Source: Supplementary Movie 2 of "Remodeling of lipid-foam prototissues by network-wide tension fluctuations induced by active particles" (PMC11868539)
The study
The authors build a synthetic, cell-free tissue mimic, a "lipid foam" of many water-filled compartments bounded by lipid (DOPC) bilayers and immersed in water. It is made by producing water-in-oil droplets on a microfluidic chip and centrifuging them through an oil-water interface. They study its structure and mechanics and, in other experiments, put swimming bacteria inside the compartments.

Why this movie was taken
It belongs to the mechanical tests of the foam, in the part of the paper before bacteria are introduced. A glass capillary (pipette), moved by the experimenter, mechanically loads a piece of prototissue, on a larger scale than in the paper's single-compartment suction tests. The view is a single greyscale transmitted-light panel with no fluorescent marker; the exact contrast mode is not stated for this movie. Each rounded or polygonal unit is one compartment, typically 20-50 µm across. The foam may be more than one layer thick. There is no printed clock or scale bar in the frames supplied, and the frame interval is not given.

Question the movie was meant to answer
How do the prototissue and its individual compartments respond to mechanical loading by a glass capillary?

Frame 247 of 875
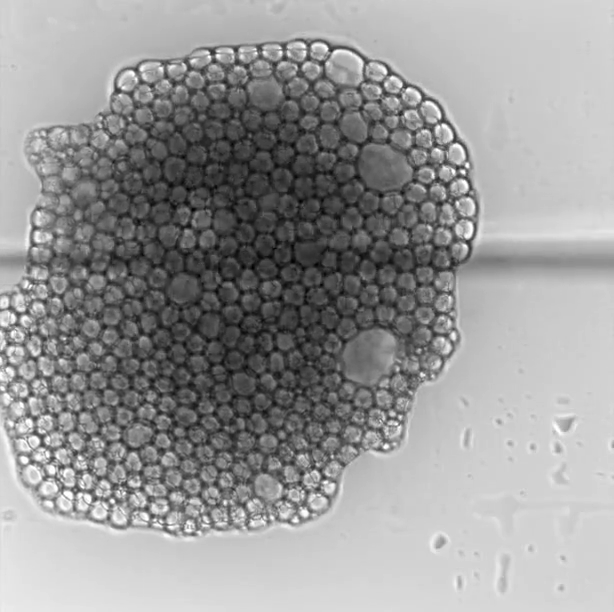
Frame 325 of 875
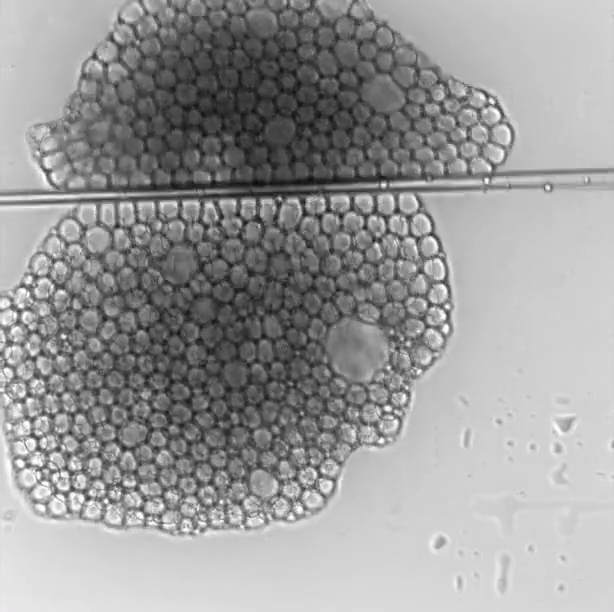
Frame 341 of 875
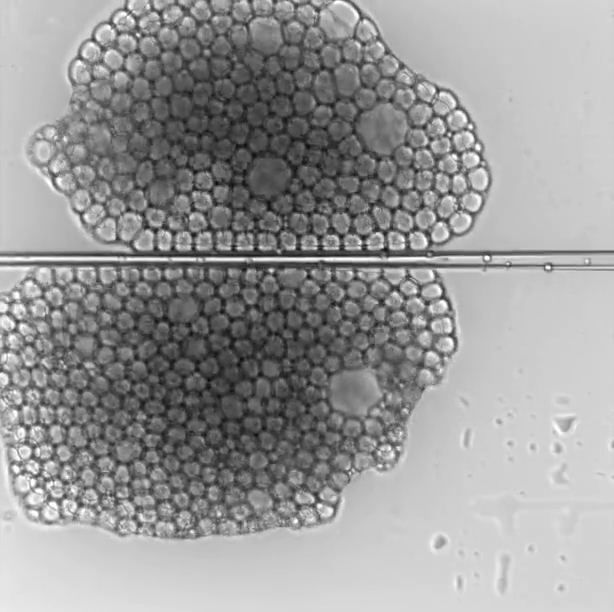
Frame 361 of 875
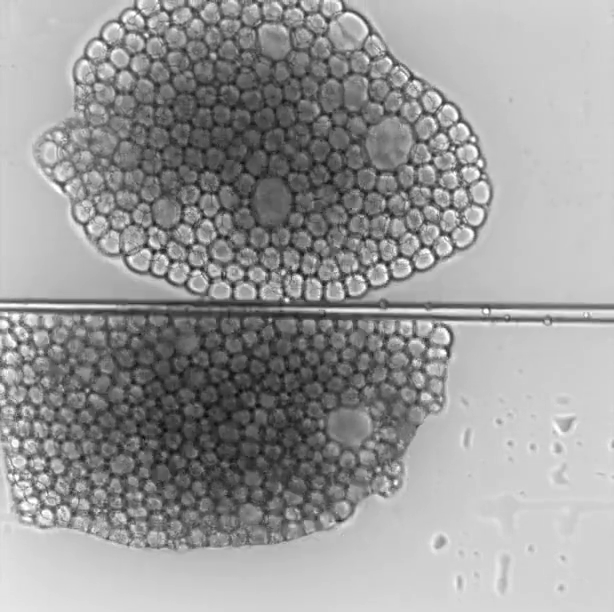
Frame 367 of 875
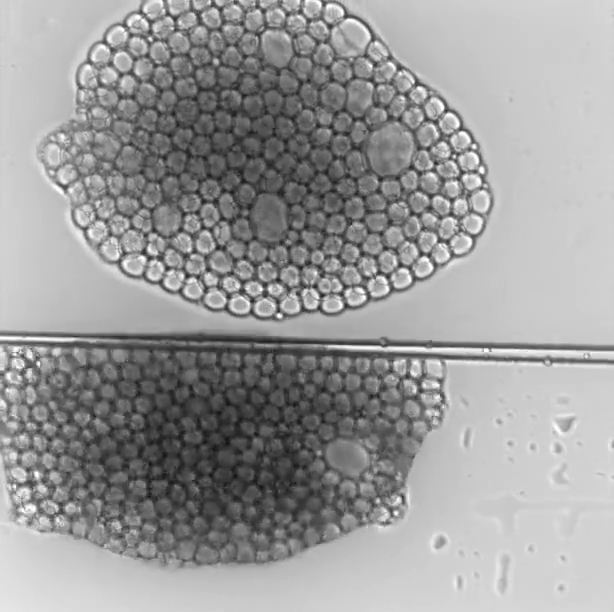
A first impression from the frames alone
The cut makes a long new outer face with no leaky or ragged edge, which raises the question of where the extra membrane comes from. Seen: the foam is parted along its whole width, and the upper piece's freed edge is a continuous row of intact, convex compartments that stays stable for about 100 frames. Established: a single bilayer shared by two compartments cannot simply be peeled into two water-facing walls, because each side would keep only one leaflet with its tails exposed. Inference: one of three things must be true. A lipid or oil reservoir at compartment junctions supplies membrane quickly, neighbours already have their own separate bilayers that merely adhere, or compartments on the cut line are sacrificed and their lipid reused. Each option implies a different foam architecture. The notes describe the division but not this membrane budget.

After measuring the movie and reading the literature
Cut lipid foam keeps a clean, closed edge
In one movie of one cut, a glass rod parts a foam of lipid-walled water compartments and the one freed edge stays smooth, with all 27 tracked edge compartments still followed afterwards, but a label-free movie cannot show leakage or where the extra lipid comes from.

What cannot be shown comes first. The movie has no dye, so leakage and lipid source are untested, and it shows one plane of a foam that may be several layers thick. It is one cut with one freed face; the other two movies contain no cut.

The question is sound. An outer compartment in water needs a full bilayer, and if neighbours share one, parting them should leave each a single leaflet.

The clean edge is real. The upper face rests beside the capillary and peels away at 357-367. Then 27 of 27 edge compartments were followed to 471 without a step failure or merger; in direct first-to-last matching 26 of 27 agree and one does not. Optical contrast is not lost at this edge, but it starts lower than at the old edge and the proxy has no positive control. The lower face stays on the glass, and a large compartment in that piece is lost from view near 467, perhaps out of plane.

Was a row sacrificed? Back-tracking puts the two face rows 16.5 px apart before the cut, against 19 px between neighbours and about 33-38 px expected for a lost row; 15 of 16 upper-face compartments had a partner within 27 px. Against this, the tracking squeezes rows near the glass, rigid shift would give almost no gap, and counts rise after the cut. There is no net in-plane deficit, but compartments probably entered from other layers and could mask losses. Sacrifice is disfavoured, not excluded.

The first reader's three options are incomplete. The foam already has a water-facing envelope, and glass arriving from above may push it inwards. Junction lipid could help: the paper draws junctions where bilayers unzip and shows oil pockets in some preparations, and Movie 3's junctions hold 37% of red signal in 11% of lit pixels (different preparation). My rough estimate is that the new faces are 4-9% of the top-plus-bottom envelope. Envelope spread plus junction supply is my preferred account, at about 0.5, and is inference.

The main fact is in the source paper: divided neighbours stayed intact and healed, and Fig. 2a prints this very edge. I found no account there of the extra leaflet, and my searches found no cut water-immersed foam analysed this way. What is left is a fair, testable question about a reported event, not a new phenomenon.

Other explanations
1. Compartments on the cut line are sacrificed and their lipid reused. Against: no net in-plane deficit (15 of 16 face compartments had a close partner across the line). For: compartments seem to enter the plane and could mask losses, 5 tracks end under the glass, 1 of 16 has a 37 px gap, and a bead of unknown origin sits on the edge. About 0.2.
2. Neighbours have separate bilayers that merely adhere. For: half FRAP recovery alone does not exclude it (my inference). Against: resolved three-way junctions, dye spreading through one connected hydrophobic phase, droplet-monolayer preparation. About 0.1.
3. Parting along an existing water-filled gap. Against: the field looks confluent at 241-249. For: no 3D data. About 0.1.
4. Slow leakage, or lipid brought by the glass. Not testable; beads are on the glass beforehand. About 0.1.

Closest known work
Nearest: PMC11868539 (opened, the source). Same cut, with intact compartments and healing already reported. Left as new: only the row test and the unanswered question of the extra outer leaflet.
PMC7407938 (opened, keyword passages): same Span-80-to-PC exchange giving honeycomb bilayer-joined droplets; differs in staying in oil and not being cut in the passages read.
PMC7192927 (opened, keyword passages): bilayer/monolayer tension sets packing in printed networks in oil; no cutting in the passages read.
PMC5377250 (not opened, abstract opening only): droplet networks in hydrogel with a bilayer at the outer wall.
Villar et al. 2011, droplet networks in aqueous environments, seen only as a reference; possibly the nearest architecture, not opened.

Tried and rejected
Debris from burst compartments: rejected only for beads outside the foam, already on the capillary as it came into focus; Movie 1's pipette carries similar beads. The bead on the new edge is unexplained.
Band counting as a loss test: inconclusive; counts rise after the cut.
Loss of the large round compartment in the lower piece: last seen near 467, then not re-found. Rupture and sinking out of plane cannot be separated, so "compartments stayed intact" is not shown for the lower piece.
Foam area and perimeter across the cut: the mask includes the capillary and the piece is cropped, so not used.

